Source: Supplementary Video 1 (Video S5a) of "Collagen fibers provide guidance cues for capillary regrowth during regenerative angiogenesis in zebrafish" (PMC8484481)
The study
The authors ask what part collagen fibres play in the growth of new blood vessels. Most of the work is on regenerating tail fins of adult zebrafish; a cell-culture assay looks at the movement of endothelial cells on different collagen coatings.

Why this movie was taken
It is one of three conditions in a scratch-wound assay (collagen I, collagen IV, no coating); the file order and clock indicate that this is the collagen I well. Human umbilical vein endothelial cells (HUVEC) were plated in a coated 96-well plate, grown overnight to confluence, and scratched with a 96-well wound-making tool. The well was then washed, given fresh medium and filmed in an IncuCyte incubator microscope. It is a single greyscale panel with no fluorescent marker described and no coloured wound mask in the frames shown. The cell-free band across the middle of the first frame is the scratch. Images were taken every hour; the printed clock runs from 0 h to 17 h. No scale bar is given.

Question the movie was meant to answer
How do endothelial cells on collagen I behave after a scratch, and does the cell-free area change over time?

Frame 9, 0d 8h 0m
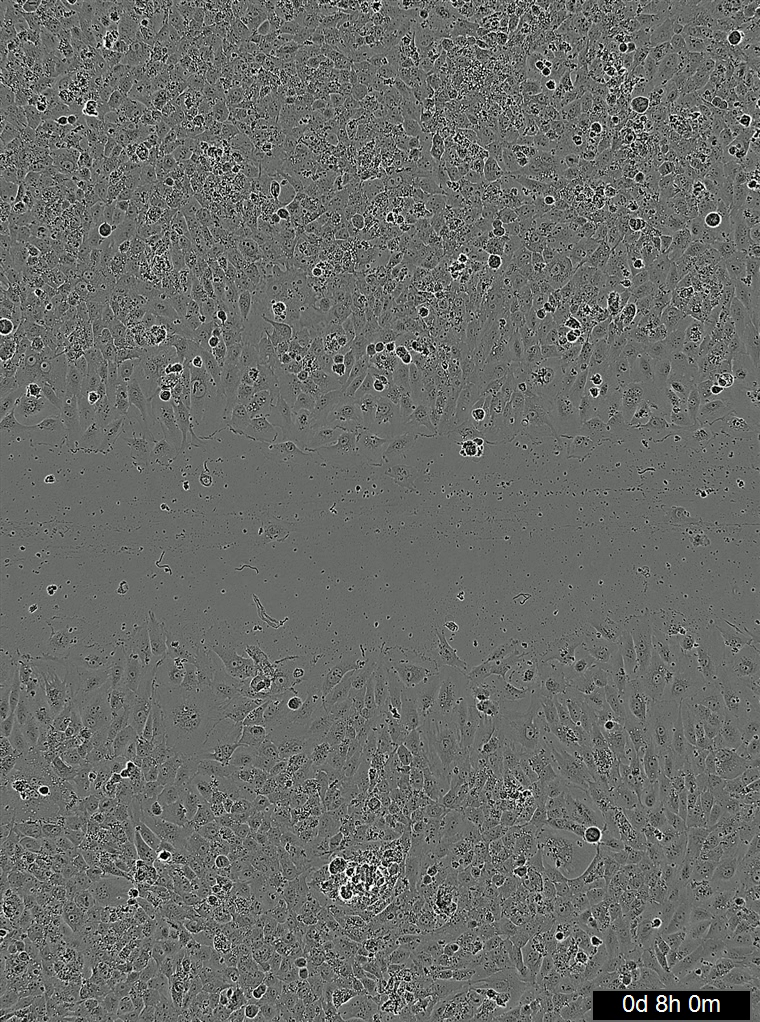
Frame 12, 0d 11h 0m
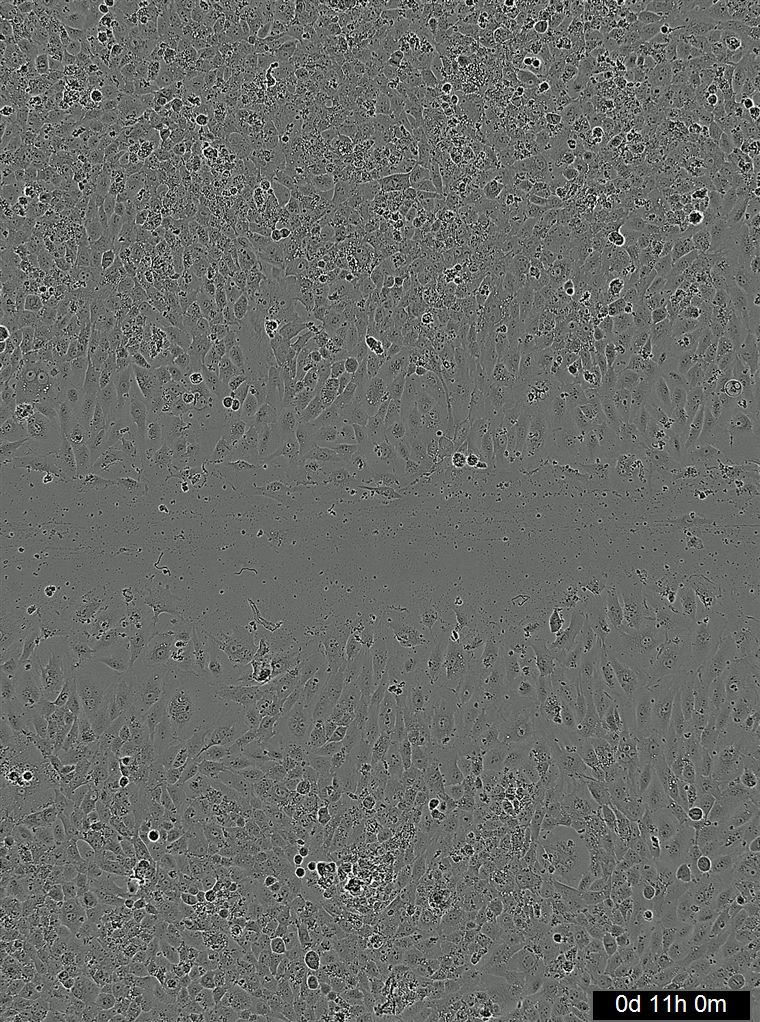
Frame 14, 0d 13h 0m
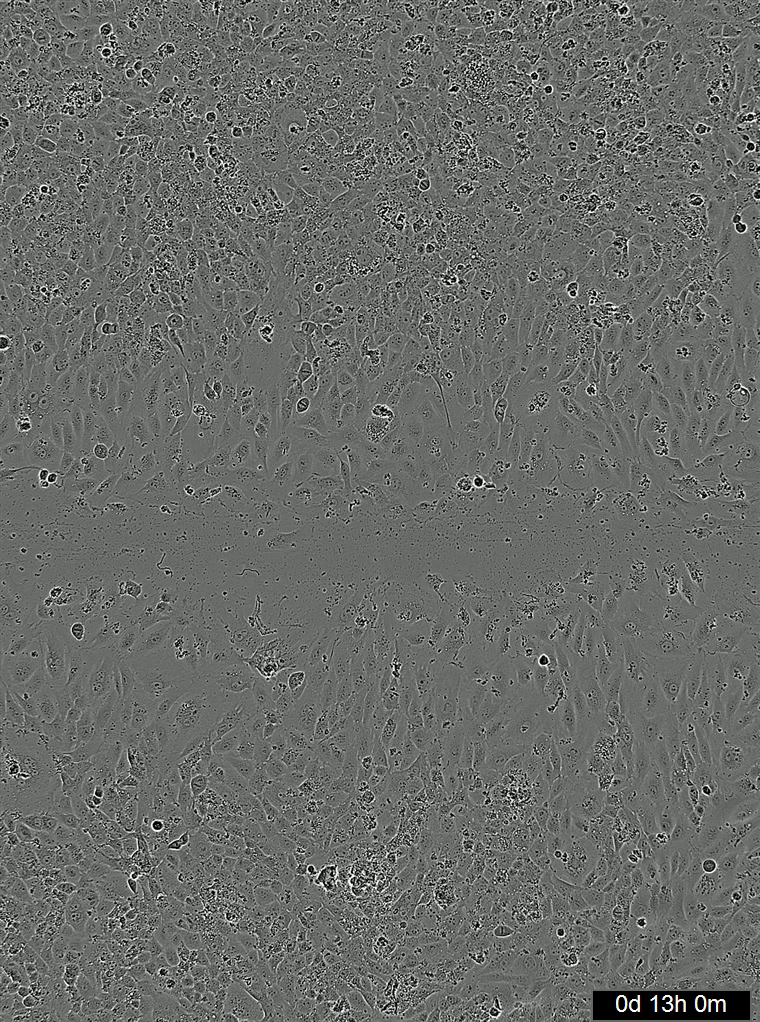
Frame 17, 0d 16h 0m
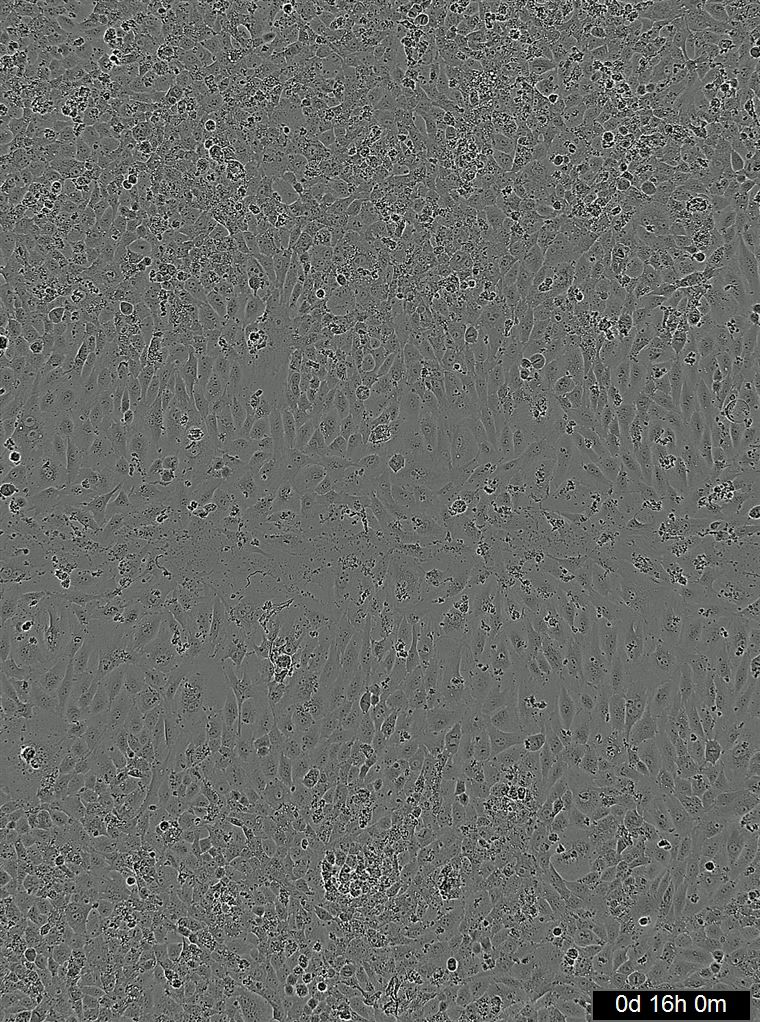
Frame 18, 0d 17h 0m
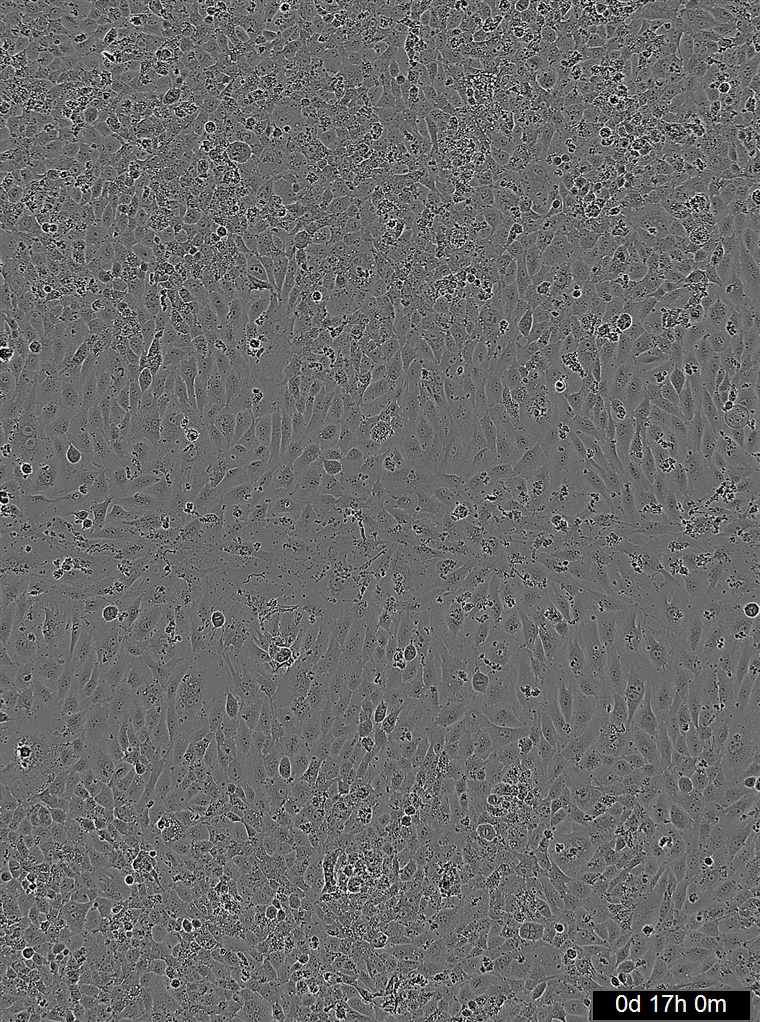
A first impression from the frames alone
A rounded body appears to become a ring that slowly empties into a large clear vacuole. Seen: a refractile rounded cluster sits on or in the sheet around 7-8 h. From 9 h a sharply outlined ring with granular contents lies at about the same place relative to its neighbours. The ring persists each hour, moves forward with the sheet, and by 16-17 h looks larger and emptier. Known: endothelial cells can engulf dying cells, and HUVEC in three-dimensional collagen form large intracellular vacuoles that can become lumens, with α2β1 implicated. Inference: this may be a neighbour engulfing and digesting a dead or living cell, or a lumen-like vacuole growing in a flat culture on collagen I. Its persistence for about eight hours argues against mitosis or a brief bleb. That the early cluster and the later ring are the same object is not proven at one frame per hour.

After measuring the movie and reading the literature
Rounded body swells into a see-through bubble
One bright rounded body on a moving endothelial sheet turned into a widening see-through bubble; as one of the two similar bubbles in the uncoated well began to swell and clear with no cell touching it, a dying cell swelling is more likely than a neighbour eating it or a vessel-like cavity opening, though no death marker was used.

What could not be tested comes first. These movies have no death dye, no membrane marker and no optical sections, and a test of whether the ring slides over its neighbours failed. The cause is therefore inferred.

The observation itself holds, for one object in the collagen I movie. A refractile rounded body lies behind the upper front at 6-8 h, is granular at 9 h, and by 10 h a thin circle surrounds bright contents. From 11 to 17 h its radius rises every hour from 9 to 13 px, doubling its area. At 11-16 h its ring score beats all 400 random sheet positions; at 17 h it does not. The 6-9 h link is likely, not proven.

The ring loses its dense contents, but 'empty' is too strong. Its interior contrast falls from 70 to about 30 and settles in the upper part of the range of nearby sheet (median 20-22). That suits a see-through object over the cells, though a vacuole within a flat cell is not ruled out. A dense body sits at the rim from 12 h.

Two similar rings occur in the uncoated well. All three rings pass from a bright granular body to a larger, clearer circle. One of the three begins on bare substrate with no cell touching it: from 7 to 9 h its radius grows from 7.5 to 9 px and its interior contrast falls from 53 to 29. A cell is near from 10 h. So neither a host cell nor a collagen coating is needed for such a ring to start. None was found on collagen IV, by a search too weak to show absence.

Some measurements do not fit simply. Both uncoated rings later shrink to about 7 px beside cells or debris, and the main ring does not. The host-free ring still has contents at its clearest, and it jumps 33 px between 6 and 7 h, so its earlier history is uncertain.

A dying rounded cell swelling into a blister is the best explanation, about 70%. Ballooning of uncleared dead cells is known, although faster. An engulfed corpse in a widening vacuole remains at about 18%, since entosis follows a similar order. A lumen vacuole is unlikely in flat culture.

The source paper does not report these rings in the text passages read, Fig. 8, the supplement text or Fig. S6. What remains is a slow, unlabelled example of a known kind of event, so interest is low.

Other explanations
1) Engulfed or entotic corpse in an enlarging host vacuole, about 18%. For: the main ring stays with the sheet for hours; dense contents shrink as the ring grows, the published order of entosis. Against: no host outline or crescent nucleus resolved; ring B starts without a host (1 of 3). Missing test: depth or host-membrane marker.
2) Lumen-like vacuole in a living cell, about 4%. For: HUVEC form vacuoles in 3D collagen. Against: flat culture, rounded refractile start, two similar rings without collagen. Missing test: fluid-phase dye.
3) Floating droplet or debris bubble, about 5%. For: optically thin; A moved about 15 px and B 33 px in an hour. Against: the main ring emerges around granular contents and stays with the sheet for 7 h.
4) Gap between cells, mitosis or focus artefact, about 3%. For: at 17 h the rim score is within the random range. Against: closed growing circle at 11-16 h, scores above all 400 random positions.

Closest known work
Nearest: PMC5216131 (passages opened): apoptotic cells not cleared in culture go on to secondary necrosis with membrane swelling and ballooning. Same: swelling of an uncleared dying cell. Differs: macrophages and 293T cells, induced death, minute-scale imaging. Left as new: only a slow (about 7 h), unlabelled example in a HUVEC scratch assay.
PMC5682879 (passages opened): rounded enlarging extrusions after permeabilisation, separable from lysis; macrophage pyroptosis, fast.
PMC10907354 (passages opened): entosis stages, inner cell shrinking while vacuole enlarges; nearest for the engulfment rival; review centred on tumours.
PMC5598984 (passages opened): HUVEC vacuoles and lumens in 3D collagen; living cells, 3D.
PMC11393741 (oncosis review) and PMC11677252 (HUVEC pyroptosis with scratch assay): search results only, not opened.

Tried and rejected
- Patch matching to see whether the ring slides over the sheet: enough matches in 1 of 10 intervals, so undecided.
- First ring census returned nothing, probably out of time; a simple ring template ranked rounded cells above the target. Adding angular completeness and smooth interior placed the main ring 4th on its sheet and showed two rings in the uncoated well.
- Linking hits over time recovered the main ring for only 4 frames; hence no rate per well.
- A left-edge candidate was a pair of nucleus-like rings in a flat cell.
- Earlier wording that B swelled alone until 10-12 h was narrowed: close view shows a cell near B from 10 h.

